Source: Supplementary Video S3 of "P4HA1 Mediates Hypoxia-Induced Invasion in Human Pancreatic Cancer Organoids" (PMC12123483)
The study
The authors grow organoids from surgically resected pancreatic ductal adenocarcinomas, embed them in collagen I gel, film them in normal (20%) or low (1%) oxygen, and test whether oxygen level and the collagen-modifying enzyme P4HA1 affect how they behave in the gel.

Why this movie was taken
It is the control for the P4HA1 knockdown in hypoxia (the knockdown is Video S4). The organoid carries the empty lentiviral vector, selected with puromycin. The patient line is not stated for this movie; the knockdown experiments used PDO4 and PDO11. One panel, transmitted light (differential interference contrast, 10x objective), with no fluorescent marker shown. The printed clock, read as h:min:s, runs from 0:00:00 to 91:31:35 over 184 frames, so about 30 min per frame; the methods give 60 min for hypoxia and 30 min for normoxia, a mismatch not explained. Scale bar 200 µm.

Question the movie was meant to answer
How do the shape, outline and surroundings of a control organoid in collagen I change, if at all, over about four days in low oxygen?

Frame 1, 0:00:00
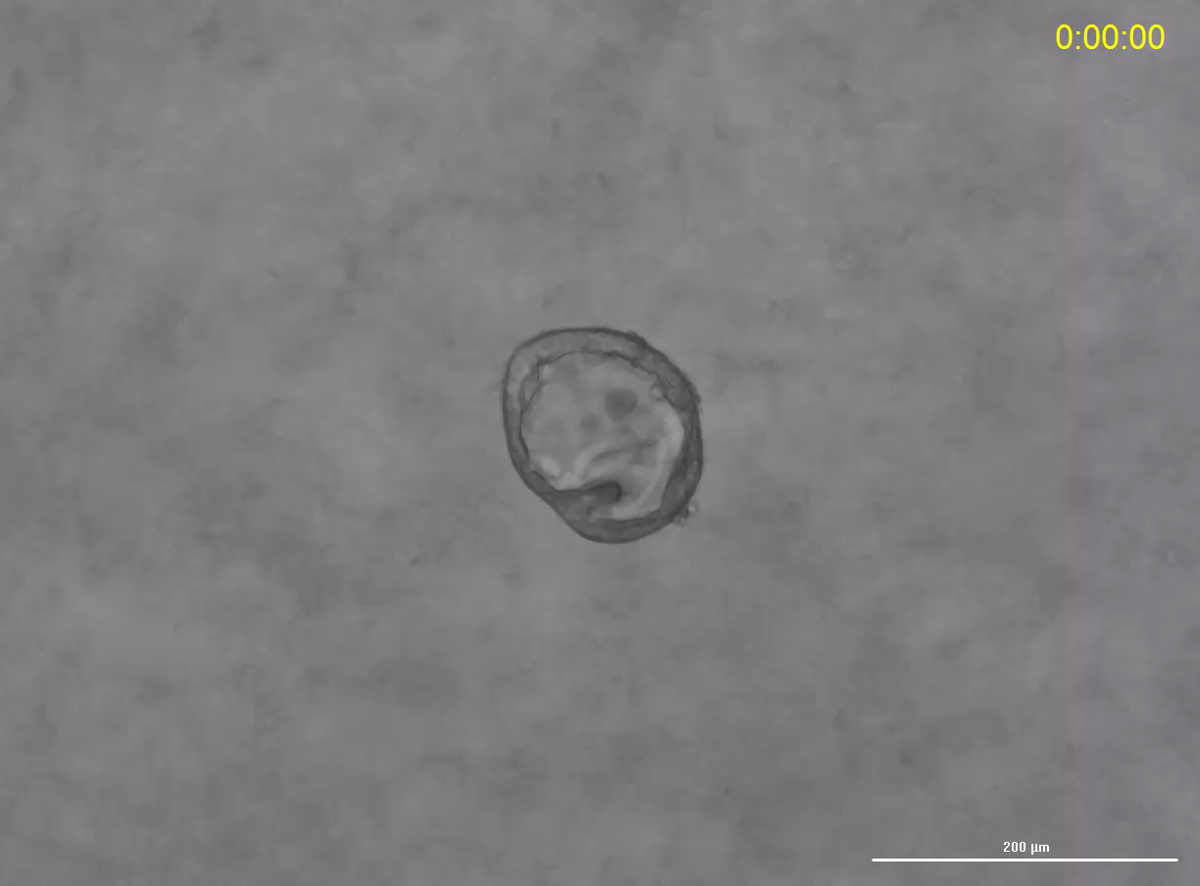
The tumour cells here form a cyst: an epithelial wall about 10–20 µm thick, probably one cell layer in most places, closed around a fluid-filled lumen, the whole roughly 130 by 140 µm. Ductal cancer organoids usually keep some of the polarity of the duct, with apical surfaces facing the lumen, basal surfaces gripping the matrix through integrins, and ion and water transport into the lumen holding the wall taut. Around it lies collagen I, the main fibrous protein of pancreatic tumour stroma, which can prompt carcinoma cells to extend protrusions and invade.

Low oxygen should stabilise HIF-1α, which in other cells raises P4HA1, the prolyl hydroxylase subunit that helps new collagen fold into stable triple helices. This empty-vector organoid retains its P4HA1, so it sets the baseline for the knockdown: does the epithelium stay a closed cyst, or breach its edge and remodel the gel?

At the start the cyst is intact and not invading. Its outer border is smooth and continuous, with no strands entering the gel, which shows no obvious alignment around it. A fold or ridge of epithelium juts into the lumen from one side, and a few small rounded bodies cling outside, probably shed cells or debris.

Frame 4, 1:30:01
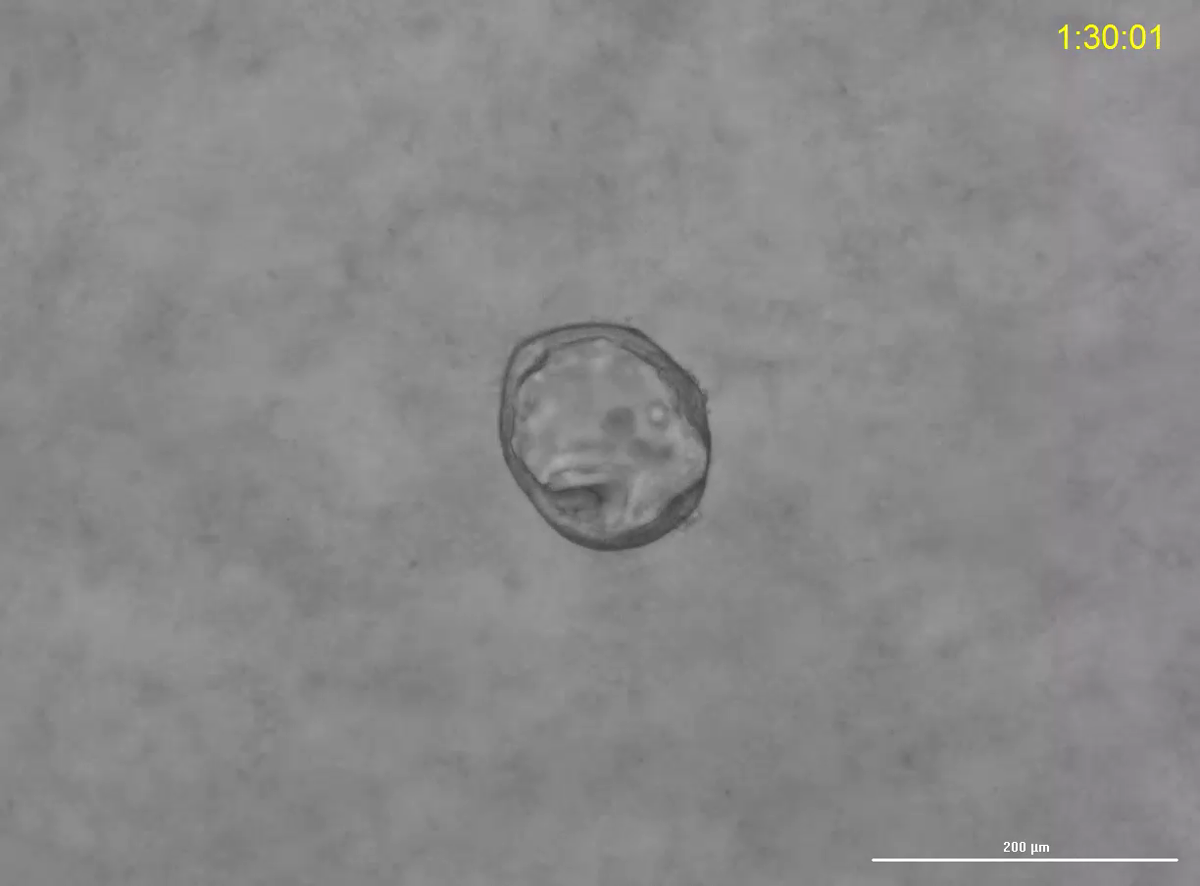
The cyst is inflating: its epithelium is being stretched around a growing lumen rather than gaining much tissue. In 90 minutes the organoid widens steadily from about 130 by 140 µm to roughly 138 by 150 µm, which would be close to a fifth more volume if it also deepened in proportion. The wall thins over the same period, most clearly along the side farthest from the fold and at one lateral patch, and the flattened flank beside the fold rounds out.

Cell division would be too slow to explain this and would not thin the wall. The likelier cause is ion transport into the lumen, with water following by osmosis and tight junctions holding the pressure. Passive osmotic adjustment to the new gel or medium could do the same, and a small focus shift may exaggerate the thinning. The fold looks broader and less sharply projecting, perhaps because tension is starting to draw it out. The basal edge stays closed, with no strands entering the collagen.

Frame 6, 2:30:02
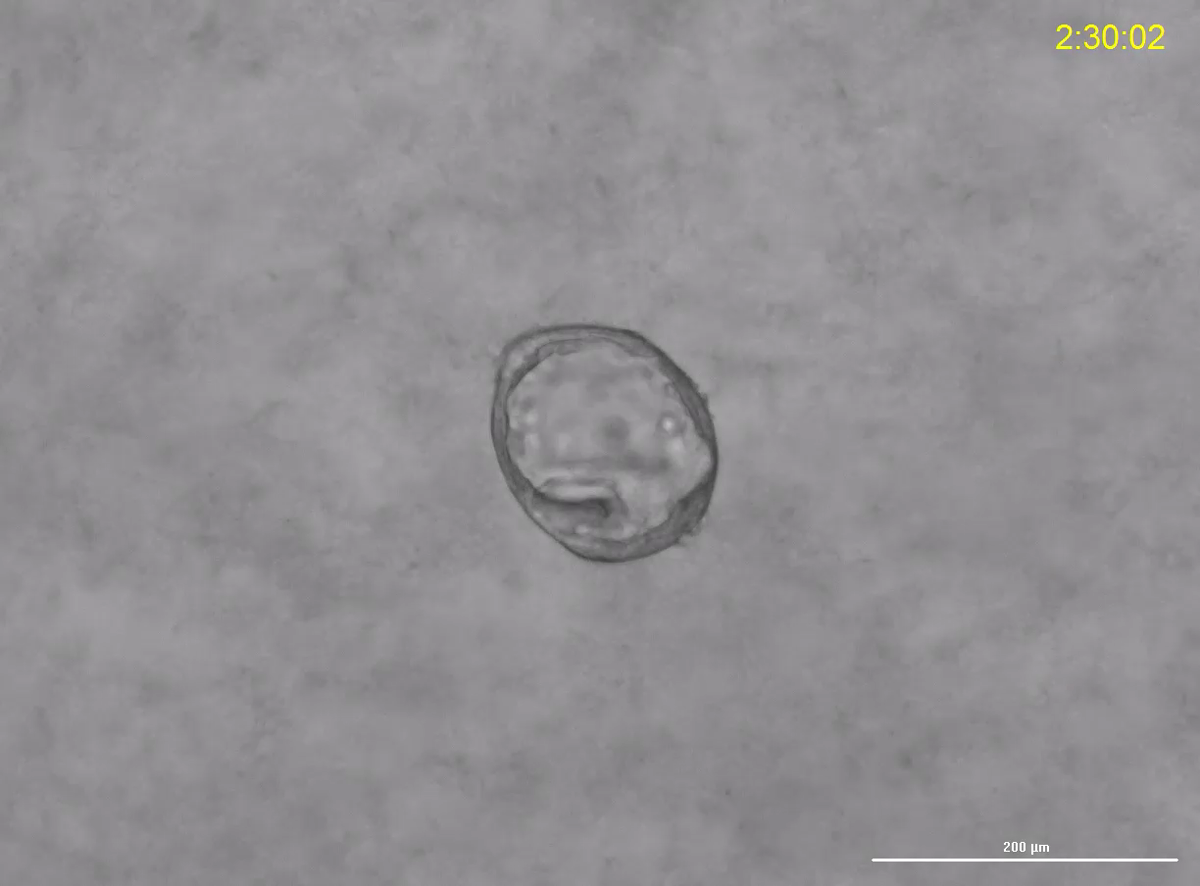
The epithelium keeps inflating as a closed cyst, with no sign of slowing. In this hour the organoid grows from about 138 by 150 µm to 149 by 156 µm, roughly 15–18% more volume if depth kept pace, a rate at least matching the previous 90 minutes. A quick passive osmotic adjustment should be fading by now, so sustained ion and water transport into the lumen looks somewhat more likely, though gel or medium equilibration is not excluded.

The wall yields unevenly: both flanks and the fold-bearing end move outward while the opposite end barely shifts, perhaps reflecting local differences in cell stiffness or gel resistance. The lateral patch stays thin, but other stretches remain broad, so thinning is not general. The fold now looks longer and better defined, which weakens my suggestion that tension was drawing it out, although focus affects its outline. The bodies on the basal side move outward with the edge, and no invasive strand is visible.

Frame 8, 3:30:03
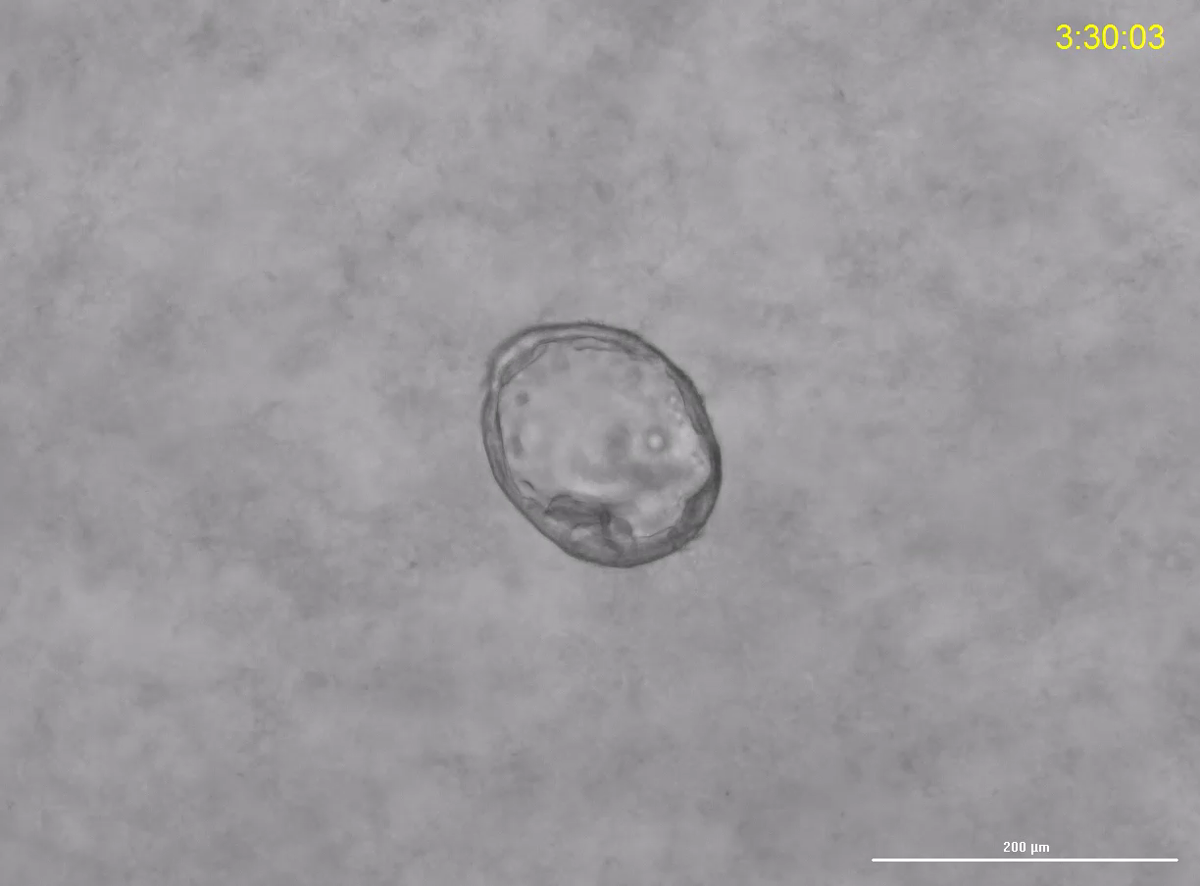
The cyst keeps filling, though more slowly, and its infolded epithelium now seems to be giving up slack to the expanding wall. The organoid grows from about 149 by 156 µm to 157 by 161 µm. Its outline area rises about 7%, roughly 10% more volume if depth kept pace, against about 17% in the hour before. This still fits ion and water transport into a sealed lumen, with rising wall tension or gel resistance perhaps slowing it, although the frames cannot identify the transporters.

The fold changes most: its long, shelf-like edge drops back toward the wall over the hour and ends as a shorter, crumpled mass against it. Pressure and wall tension are probably drawing out the stored epithelium, letting the cyst enlarge without new cells. This revives the unfolding idea I weakened last time, though a focus change or slight rotation could contribute.

The flank nearest the fold's base advances about 6 µm, the opposite flank only about 2 µm, so the wall or gel still yields unevenly. The basal edge stays smooth and closed, without invasive strands.

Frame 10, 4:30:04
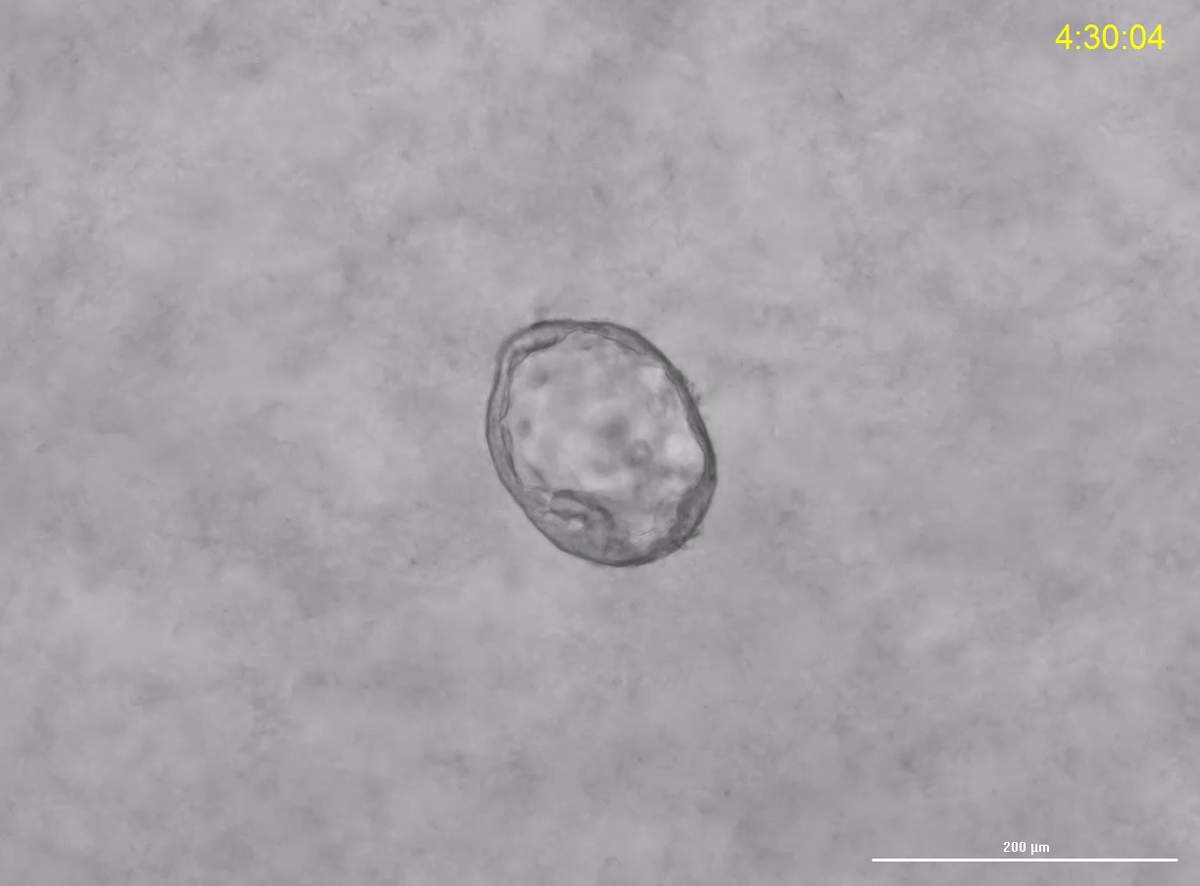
The cyst has stopped inflating and begun to give way: it fills for another half hour, to about 158 by 165 µm, then shrinks to roughly 151 by 162 µm. If depth followed, the second half hour cost it nearly a tenth of its volume, which is too fast for cell loss. Fluid probably escaped through a brief leak between cells under tension, perhaps helped by actomyosin contraction of the wall. No rupture or expelled fluid is visible, and a slight rotation could account for part of the narrowing.

Both flanks draw inward while the fold-bearing end stays put. The shoulder opposite the fold flattens and dents slightly, as a wall would when less pressure supports it. The fold persists as a rounded, arched mass, so my unfolding idea is not supported further here. Small bodies still cling to the basal surface, but the epithelium remains closed and sends no clear strand into the collagen.

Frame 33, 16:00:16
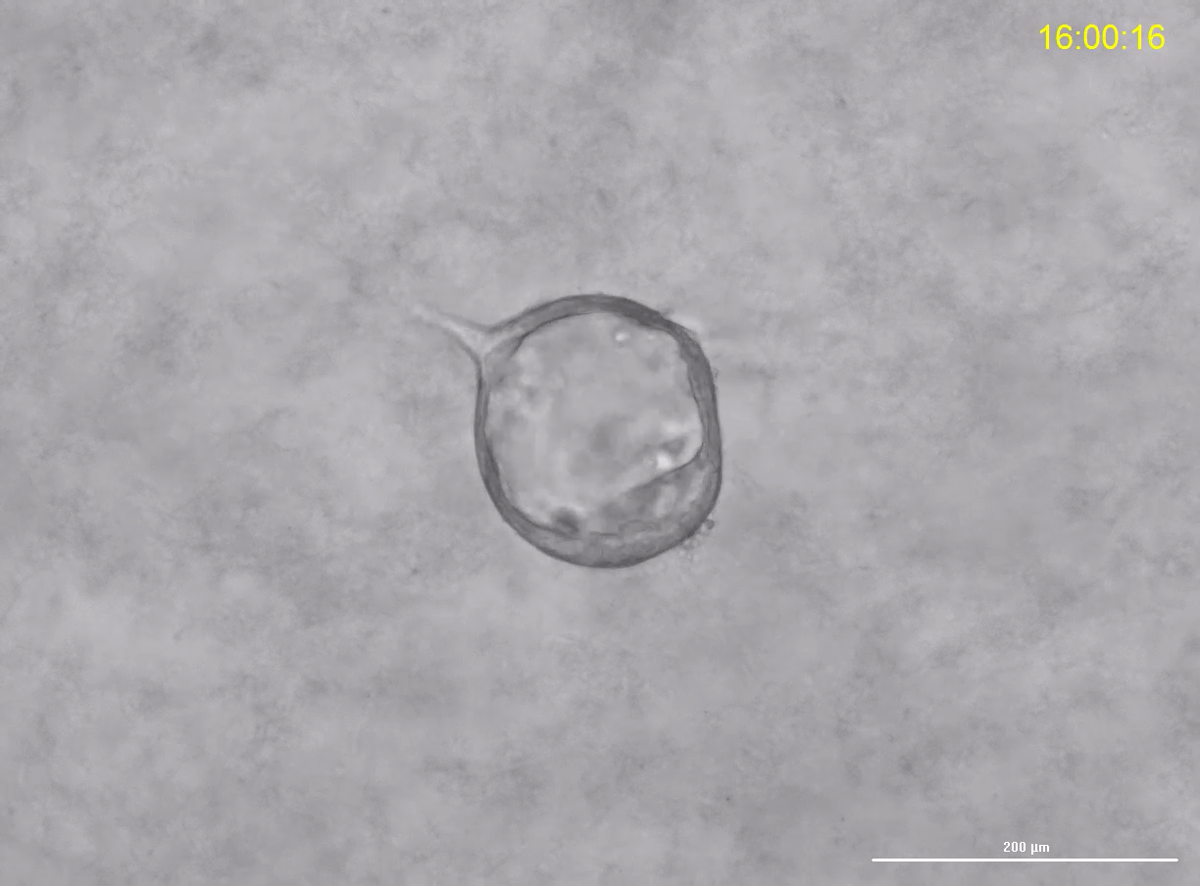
The organoid collapses a second time, then refills and pushes processes into the collagen. By 6:00 it had regained about 5% of its outline area; within the next half hour it loses about 15%, to roughly 143 by 156 µm, with a thicker wall. That is perhaps a fifth of its volume if depth followed. Gradual filling ended by a sudden drop fits a leak opening under tension and resealing, as in Hydra spheroids that tear and deflate (PMC8664257). Sudden contraction could help; neither is visible directly.

As the wall draws back, one face flattens between two corners, one of them the shoulder that dented earlier. Each corner trails a pale strand by 7:30, as if cells there still held collagen; both blunt by 12:00. The lumen meanwhile refills steadily to about 162 by 179 µm.

From the first corner a thin process emerges by 13:00 and reaches about 45 µm by 16:00, over 10 µm per hour, its cone-shaped base drawing the wall outward. A shorter one, about 15 µm, shows on the opposite flank from 13:30 to 15:30, then disappears. Actin growth and integrin grip probably drive both, but no cell body or fibre alignment can be resolved. The inner ridge persists as a broad crescent.

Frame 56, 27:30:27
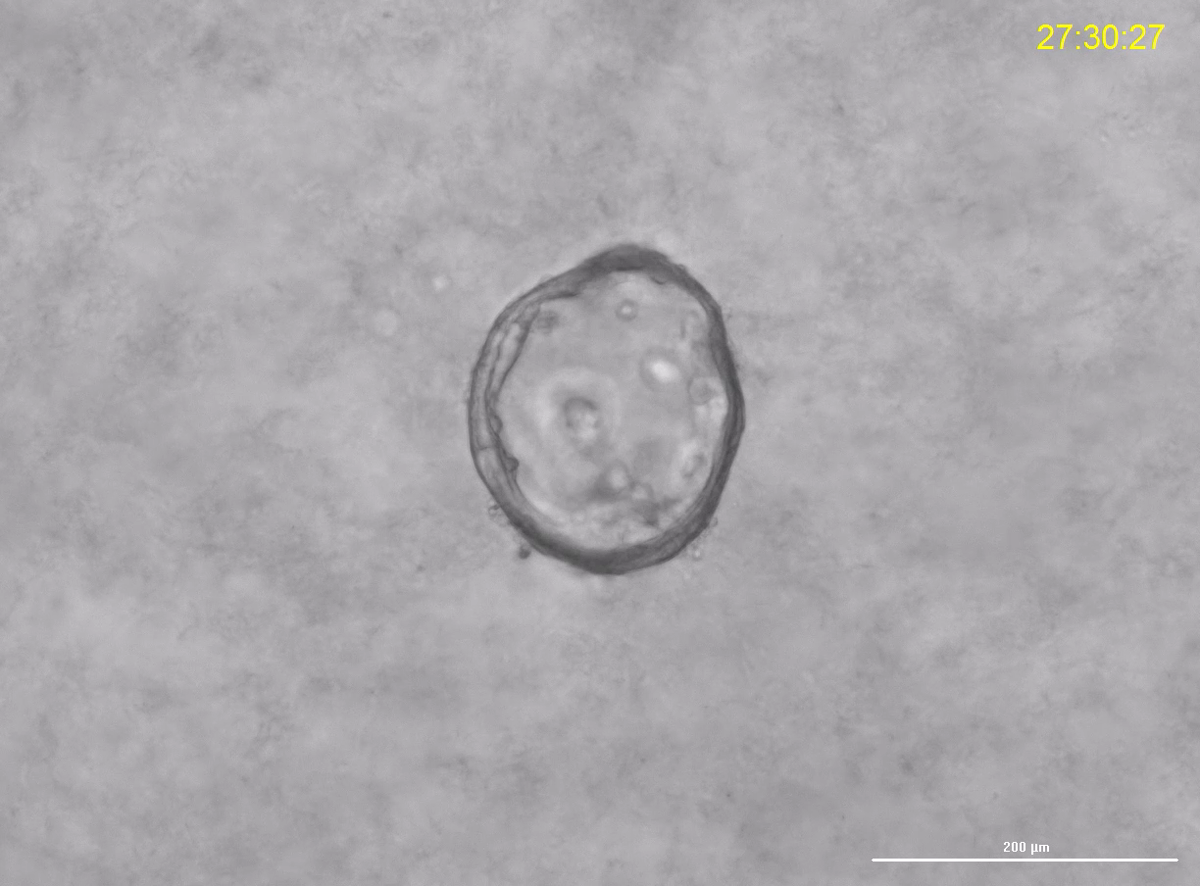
The organoid loses the tip of its protrusion to the gel, twice, and returns to inflating as a closed cyst. At 16:30 the process is suddenly shorter, and its end stays behind in the collagen as a pale blob that rounds up to about 15 µm. The stump swings toward the thickened end by 20:00 and lengthens again by 23:30. Its tip then beads off at 24:30–25:30, leaving a second rounded body of about 10 µm. The tips therefore probably held the collagen better than the process held together under tension. The bodies keep their place in the gel, as expected of cell fragments or a dying cell rather than a migrating one. The basal edge where the process stood rounds out.

The cyst grows from about 162 by 179 to 181 by 216 µm, roughly 4% volume per hour if depth followed, slower than at first, and mainly at the thickened end. The crescent ridge flattens into the wall, probably supplying epithelium, though rotation could contribute. Rounded bodies along the luminal surface could be dividing or extruded cells.

From about 23:00 the texture of the surrounding gel starts to shift toward the organoid, by about 2 µm in the nearest collagen. Swelling alone should push it away, so the epithelium is probably beginning to pull.

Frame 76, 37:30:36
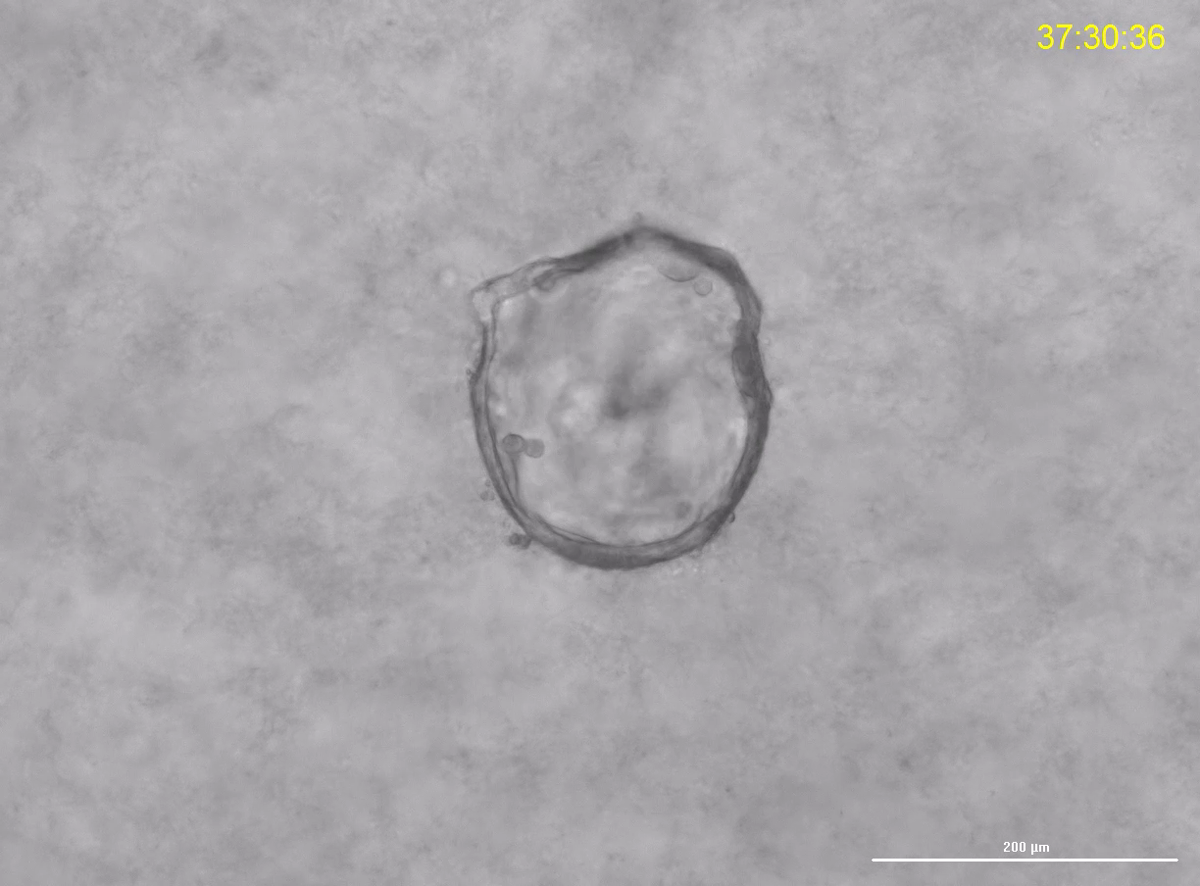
The epithelium now pulls the collagen toward itself while probing it from several places in turn, and the cyst keeps filling. Gel texture on all sides shifts inward, on average another 4 µm over these ten hours. It moves most near the organoid and less farther out, so neither stage drift nor a change of scale explains it. Contractile cells gripping collagen are the likely cause; PDAC organoids in collagen draw gel in this way (PMC9445099). Swelling glioblastoma spheroids can also draw gel inward before cells migrate (PMC11069407), so force from protrusions is not proved.

The visible points mostly withdraw. By 31:00 a pale spike tips a cone on the flank that held the old ridge, and a smaller point forms at the end that barely moves; both are gone by 32:30. A shoulder on the opposite flank then bulges, carries a thin pale extension at 34:00 and rounds off by 36:00. A corner above the first spike bears a knobbly point at 33:00, blunts, then spreads into a broad, pale lobe about 30 µm long by 37:30, continuous with the wall.

The cyst grows to about 200 by 225 µm, only about 2% volume per hour if depth followed. Its margin is now peaked and scalloped, as uneven pulling would make it. Rounded bodies on the luminal side, including a pair, may be dividing or shed cells.

